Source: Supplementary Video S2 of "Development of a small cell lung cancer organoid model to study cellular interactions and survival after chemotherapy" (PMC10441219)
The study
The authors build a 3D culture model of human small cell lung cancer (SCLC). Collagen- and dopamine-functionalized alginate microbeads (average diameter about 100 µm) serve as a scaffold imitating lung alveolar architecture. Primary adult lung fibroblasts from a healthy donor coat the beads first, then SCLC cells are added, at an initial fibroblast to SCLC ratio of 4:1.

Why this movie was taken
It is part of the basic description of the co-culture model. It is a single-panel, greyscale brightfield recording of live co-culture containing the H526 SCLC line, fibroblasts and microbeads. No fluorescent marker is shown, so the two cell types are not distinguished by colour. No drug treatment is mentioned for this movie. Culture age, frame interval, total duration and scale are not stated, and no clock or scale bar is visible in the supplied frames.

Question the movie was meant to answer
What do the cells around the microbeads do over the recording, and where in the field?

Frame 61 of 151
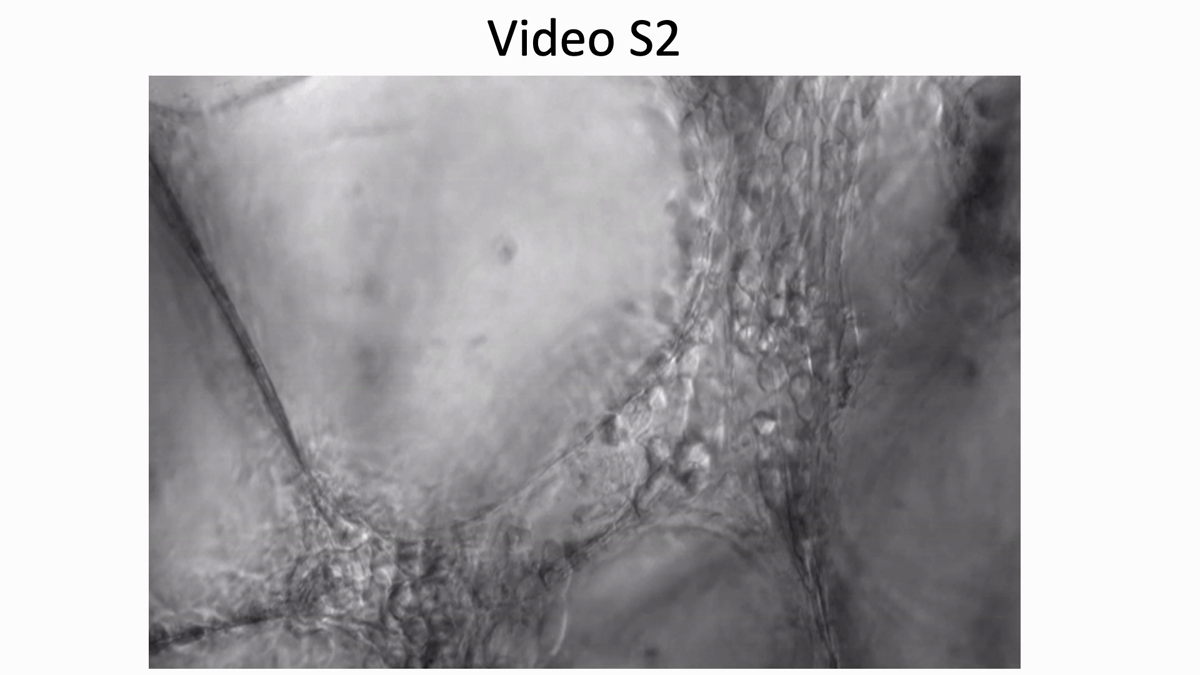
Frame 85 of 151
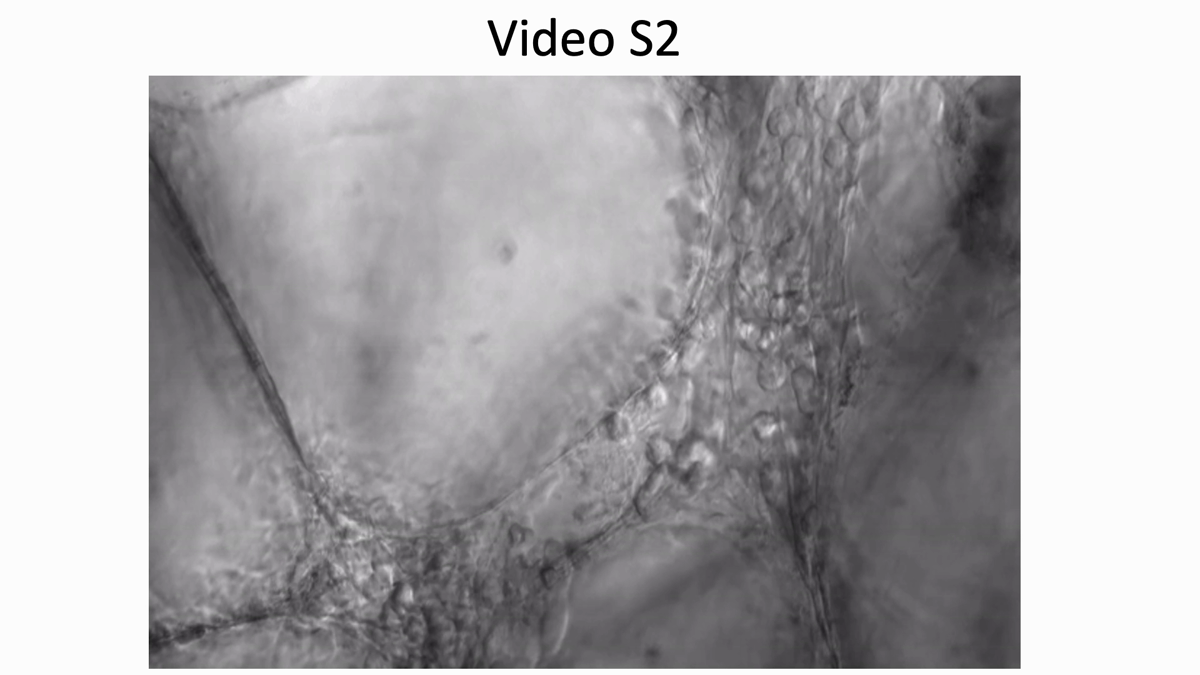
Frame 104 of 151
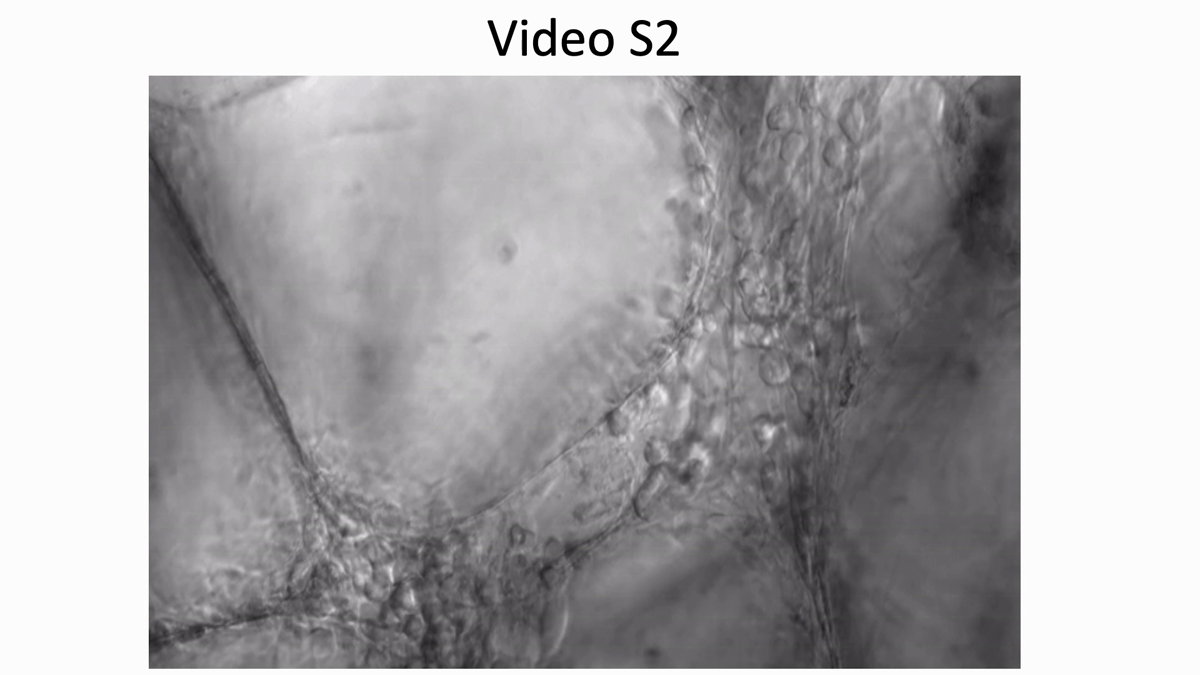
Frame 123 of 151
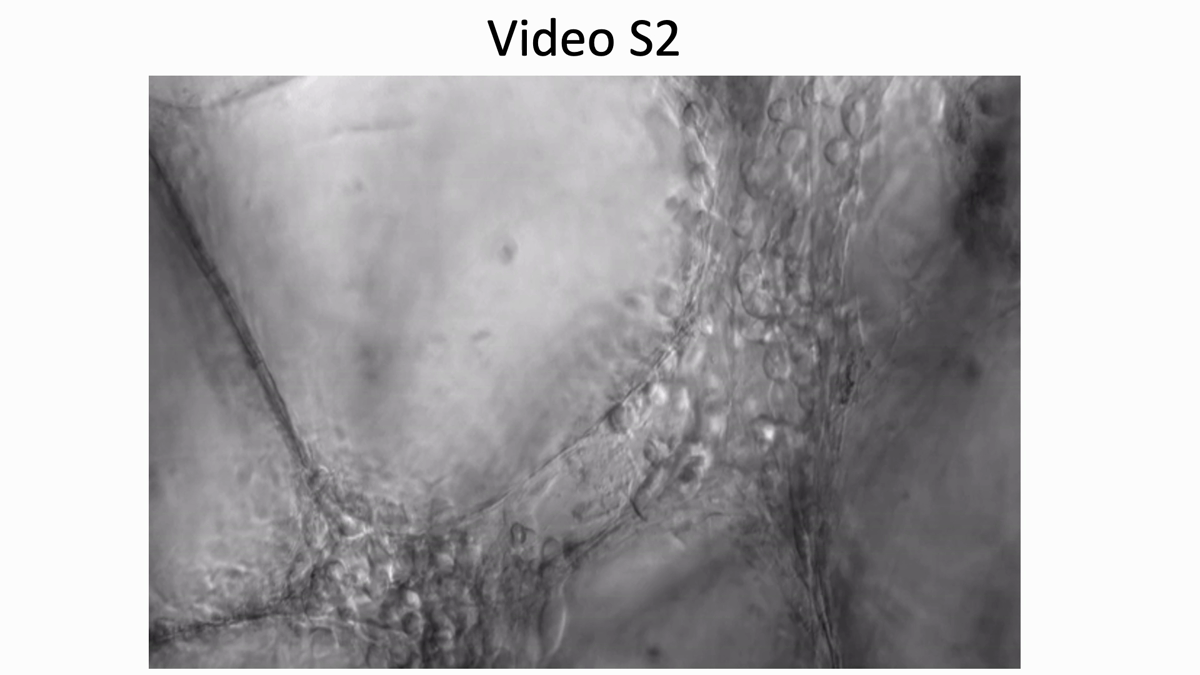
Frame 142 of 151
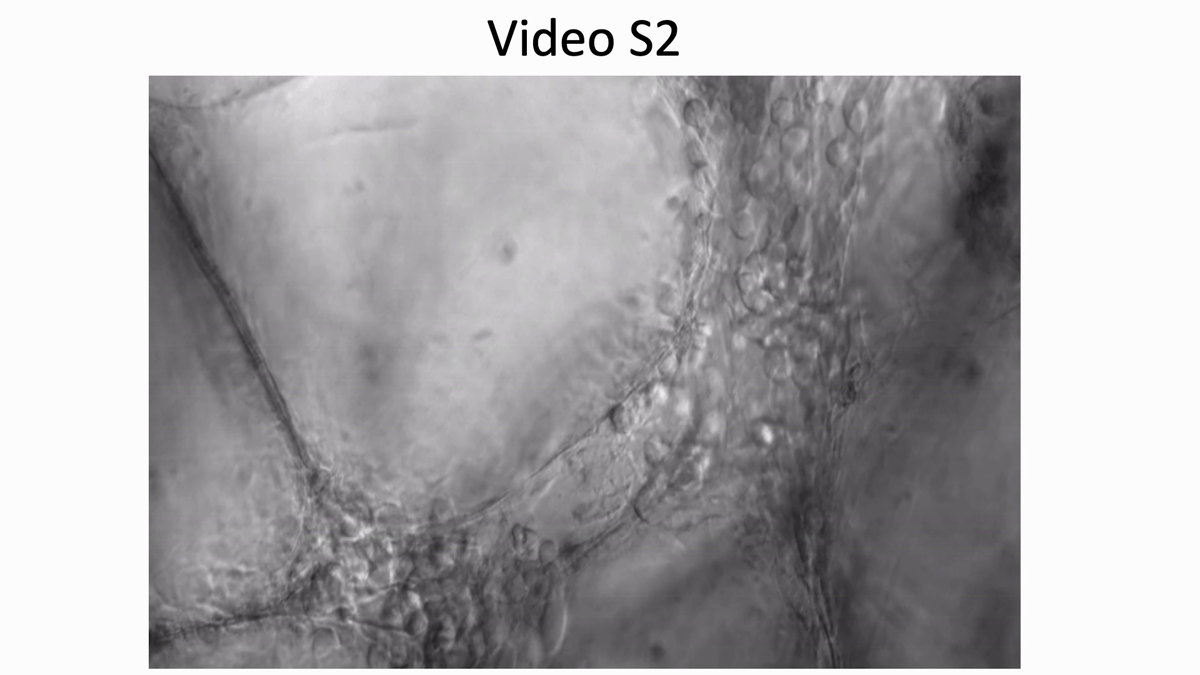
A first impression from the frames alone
A smooth boundary encloses a repacking group that becomes rosette-like. Seen: an oval outline is recognisable at the upper side of the group by about frames 43-55. By 101-110 a larger rounded boundary encloses a knot of fine contacts. From 118-123 the inside shows lines radiating from a centre, with a dark centre by 142, while the outer boundary stays in place. Known: SCLC lines cluster in culture, and neuroendocrine tumours can form rosettes in tissue. Inference: this could be a small tumour spheroid organising in a stromal niche. A cell-in-cell structure, where one cell encloses others, or a single large cell with a folded surface would look similar. The boundary lasts through many images, which argues against a one-image focus artefact, but slow depth drift could still reveal a group that already existed.

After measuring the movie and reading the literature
Neighbouring cells come to share one smooth outline
In one film of a lab model of small cell lung cancer, one small group of cells in the gap between beads comes to sit inside a smooth rounded outline, but the film cannot show whether the cells truly joined up, formed a rosette or simply moved into focus.

The tests that would settle the cause, a z-stack, a nuclear count and cell labels, cannot be run on this film, and the two tests of a radial pattern did not support a rosette. What remains is one group, in one movie.

In that group, cells in the gap beside the large bead do come to sit inside one smooth outline. The film is shorter than it looks: 151 frames contain 25 distinct images. Up to about image 15 I see an oval body with a second body below it and a line between. Over the next images fine contacts crowd the middle and one arc closes round both, on every side but the right.

The outline is more than an eye's guess. In the last seven images it is darker than all but 2 of 275 textured places well away from it, and none of the 275 matches it in darkness, roundness and steadiness together. The site was chosen by eye, so this overstates the odds. The inside changes more from image to image during the transition than before, and 0 of 69 other tiles show as large a drop; yet two tiles beside the lone cell change as much in absolute terms. The dividing line fades to 4.5-10 grey levels from 20-27, then partly returns, so I do not claim that the division is lost.

The rosette is weak. A dark central pocket enlarges in the last images, but its depth lies within the upper tenth of ordinary spots and the first image scores as high. Radial order is at or below texture, though those measures barely recover planted spokes.

Focus matters too. The specimen drifts sideways by 13 pixels, and a nearby cell blurs as bead-edge detail sharpens. A field-wide jump is excluded; a clump moving locally into view is not.

My reading is ordinary compaction of a small nest (50%), then local depth movement (28%), a single folded or dying cell or cell-in-cell (13%), a rosette (5%), and chance overlap (4%). That these are H526 cells is inferred.

The authors describe the movie only as cells moving round beads and report clusters over days; Fig 2D shows a compact NCAM-positive group, static. SCLC lines elsewhere cluster spontaneously, related spheroids become compact and smooth, and rosettes are listed for lung neuroendocrine tumours. What is new is only the image-by-image course of one small group.

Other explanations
(1) A pre-existing clump moves locally into the focal plane, about 28%. For: sample drifts about 13 px laterally while an apparently optical spot stays put; the lone cell loses sharpness (4.4 to 2.4-3.0) while bead-edge detail gains (1.3 to 1.8); tiles near the lone cell also change. Against: left fibre and debris sharpness nearly constant; the largest drop is in the group. A field-wide jump is excluded, local depth movement is not.
(2) One folded, blebbing or dying cell, or cell-in-cell, about 13%. For: fine bright contacts at u15-u17 and an inner pocket. Against: the lower body lies outside the oval in u7-u14; no engulfment followed. No nuclear stain, so not excluded.
(3) True rosette with apical centre or lumen, about 5%. For: three or four internal lines by eye; pocket larger in u21-u24. Against: neither radial measure exceeds background (weak power) and pocket depth is within the null.
(4) Chance overlap of cells and fibres at different depths, about 4%. For: 2 of 275 places have as dark a contour. Against: 0 of 275 match it in darkness, roundness and steadiness.

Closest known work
Nearest, opened: PMC10441219 (source). Same H526 / fibroblast / bead niche and clustering over days; what is left as new is only the image-by-image course of one small group.
PMC10207976 (opened at passages): SCLC circulating-tumour-cell lines spontaneously make tumorospheres with EpCAM upregulated; same clustering, no beads or group-level movie in the passages read.
PMC10416941 (opened at passages): NCI-H69AR spheroids become more compact, round and smooth-edged; same compaction, but far larger and over days.
PMC3712715 (opened at passages): review listing rosettes, palisading and organoid growth in lung neuroendocrine tumours, apparently including small cell carcinoma; tissue only.
PMC6406373 (opened at passages): Homer Wright-like rosettes in 3D collagen culture; neuroblastoma.
PMC1977548 (opened at passages): nearly all SCLC tumours tested express cadherin and NCAM; H526 not seen in the passages read.
PMC5509650 and PMC7563411 (title and abstract only): SCLC tumorospheres; entosis review.

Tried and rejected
Whole-field focus jump or splice: rejected. 151 independent images: rejected, 25 distinct. Fixed-ellipse score: unspecific, replaced by path tracing, whose first null could overlap the group, so rerun with a 75 px exclusion. Radial-pattern scores: inconclusive, planted spokes barely recovered. Permanent loss of the dividing line: rejected, contrast partly returns. Radius fall 36 to 29 px over u11-u24 not claimed as shrinkage, because early paths take in neighbouring edges. Comparison with Video S1: not possible. A check returned nothing; rerun as a check.

